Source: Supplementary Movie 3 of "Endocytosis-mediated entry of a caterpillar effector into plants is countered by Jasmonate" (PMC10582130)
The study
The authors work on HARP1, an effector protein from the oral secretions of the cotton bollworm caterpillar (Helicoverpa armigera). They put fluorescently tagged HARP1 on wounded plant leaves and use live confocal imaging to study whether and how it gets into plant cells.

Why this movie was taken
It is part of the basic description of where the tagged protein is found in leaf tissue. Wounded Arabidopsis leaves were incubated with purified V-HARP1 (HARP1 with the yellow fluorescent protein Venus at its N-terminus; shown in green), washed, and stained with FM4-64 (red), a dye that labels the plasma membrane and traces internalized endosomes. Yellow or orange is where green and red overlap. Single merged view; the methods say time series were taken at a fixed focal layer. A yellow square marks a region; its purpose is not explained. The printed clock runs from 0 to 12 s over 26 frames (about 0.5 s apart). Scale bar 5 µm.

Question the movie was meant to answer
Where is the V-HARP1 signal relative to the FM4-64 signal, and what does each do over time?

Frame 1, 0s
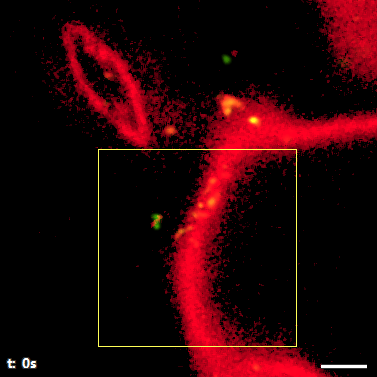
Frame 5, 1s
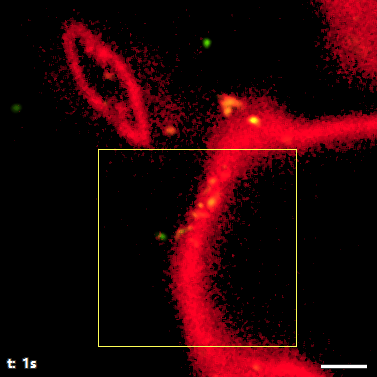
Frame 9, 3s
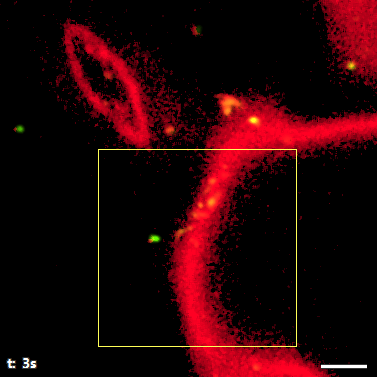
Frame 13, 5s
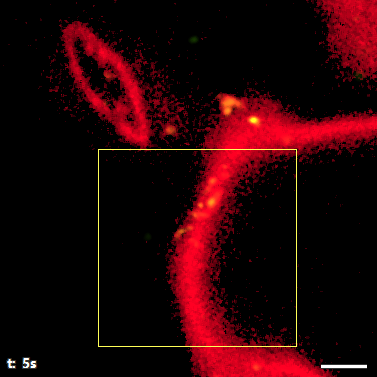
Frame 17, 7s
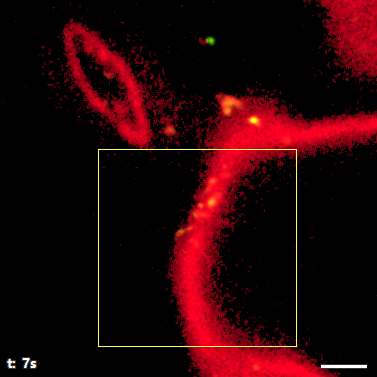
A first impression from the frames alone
No moving FM4-64 endosome is seen without V-HARP1 close by. Seen: every mobile FM4-64 spot I can follow lies beside or on a V-HARP1 body. The FM4-64 spots inside the closed outline and the isolated spot near the junction stay fixed for 12 s. Established: living leaf cells that have taken up FM4-64 usually show many moving endosomes, most of which need not carry an added protein. Inference: the mobile V-HARP1 bodies may not be a sample of the normal endosome pool. They could be V-HARP1 clumps that bind dye or membrane debris, extracellular vesicles, or vesicles released by wounding and suspended in fluid. Little endocytic uptake of dye by imaging time, or a focal layer that misses the cytoplasm, could also explain it. This bears directly on the study's question of entry.

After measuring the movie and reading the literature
Moving dye spots also carry V-HARP1
In two short leaf movies, all four bodies whose moving membrane-dye signal could be resolved also carry the caterpillar protein, and they jiggle much like loose particles, but four bodies are too few to say that ordinary moving endosomes are missing.

What cannot be decided comes first. Whether the moving bodies differ from the plant's normal endosomes needs tissue without V-HARP1, a protein-plus-dye mix without tissue, and endosome, tonoplast and viability markers. None is in these movies.

What is seen is narrower. Four of four bodies with a resolvable moving dye signal also carry V-HARP1: three here and one in Supplementary Movie 2. In the dark core 13 of 13 clear dye events lie within 1.5 um of V-HARP1. At lower thresholds lone events appear (13 of 29 above 20 grey levels), but none recurs in a neighbouring frame until the threshold drops to 16, where one pair does. Copied-in bodies several times fainter than most real ones were found; dimmer ones would be missed. The reverse does not hold in each frame: 16 of 56 V-HARP1 detections had no detected dye nearby.

One part of the finding is wrong. The two fixed spots measured, one beside the junction and one inside the outline, show V-HARP1 signal in all 26 frames, so they are not endosomes without the protein.

Green and red are probably one object rather than neighbours. The red offset follows the body's next step (r=0.43, n=47) and not its previous step (r=-0.06). Movie 2, the cleanest track, gives 0.65 and -0.21. The methods state sequential imaging, and this kind of false separation is known.

The motion is mostly like diffusion: 0.45-0.64 um2/s, with slightly negative step correlation in three of four bodies. The box body goes the other way (+0.21, faster-rising spread, drift). The speed would suit a particle of 0.7-1 um in water, hence perhaps the vacuole or the fluid of a damaged cell. That compartment is inference.

Why no lone moving endosome is seen is most simply explained by few bodies, one thin layer, fields presumably chosen for V-HARP1, and 5-7 minutes of dye. The paper's stills show dye puncta without V-HARP1, and about one third of puncta loaded in wounded wild type. If movers were a random draw, four of four would be unlikely (about 1%), but they were not a random draw. Marker overlap and inhibitors support real uptake of some granules; neither was done on moving bodies.

New here are only the count, the lag test and the diffusion estimate. Figs 3, 4, 7 and several supplementary figures were not viewed as images. The reader's doubt is reasonable but unproven; I score it low.

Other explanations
Identity of the moving bodies (about exclusive):
1. True V-HARP1-loaded endosomes in cytoplasm (authors), 0.35. For: CLC2, Rha1 and VHA-a1 overlap V-HARP1 in stills; A23/Wm reduce granules; some drift. Against: near-diffusive motion of most tracks in dark lumen; no marker on a moving body.
2. Clumps, extracellular or wound-released vesicles, or membrane debris, 0.3. For: 1 mg/ml protein, wounded tissue, dye only 5-7 min after 2-4 h protein. Against: regions are 100-600 um from the wound; fewer granules in tet8, ctl1 and patl2 (authors' statement).
3. Bodies inside the vacuole of living cells, 0.25. Fits diffusion; no tonoplast marker.
4. Bacteria or other particles, 0.05. Size fits; nothing positive.
5. Venus bleed-through giving the red, 0.05. Against: 28 of 29 fixed green spots in Movie 2 have nearby red of 64 or less, against 168 and 216 for the mobile body in frames 1-2. But many are saturated, so true green is unknown.

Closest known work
Nearest: PMC10582130 (source, opened): the same movies, and loaded fraction of all FM4-64 puncta. Left as new: only the 4/4 mover count, the channel-lag test and the diffusion estimate on these movies.
PMC3984138 (opened): non-simultaneous two-colour imaging makes moving vesicles look only partly colocalised; same optical effect, animal cells.
PMC13145352 (opened): FM4-64 labels extracellular vesicles, and dye-only artefacts occur; not leaves.
PMC4038436 (opened): Brownian-like particles of 1 um or less in banana cells, attributed to bacteria; similar motion only.
PMC7118220, PMC8211606 (not opened, search openings only): endosome subpopulations and styryl dye uptake.

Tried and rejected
Faint red events dominated by noise near membranes. First tracking of the box body locked onto membrane red, redone with peaks; box and left still contain mislinks (left red-green median 25 um2), so left is unusable alone. Fixed spots as V-HARP1-free: rejected for both measured. Searches for leaf endosome speed and FM4-64 timing gave no comparable measurement.

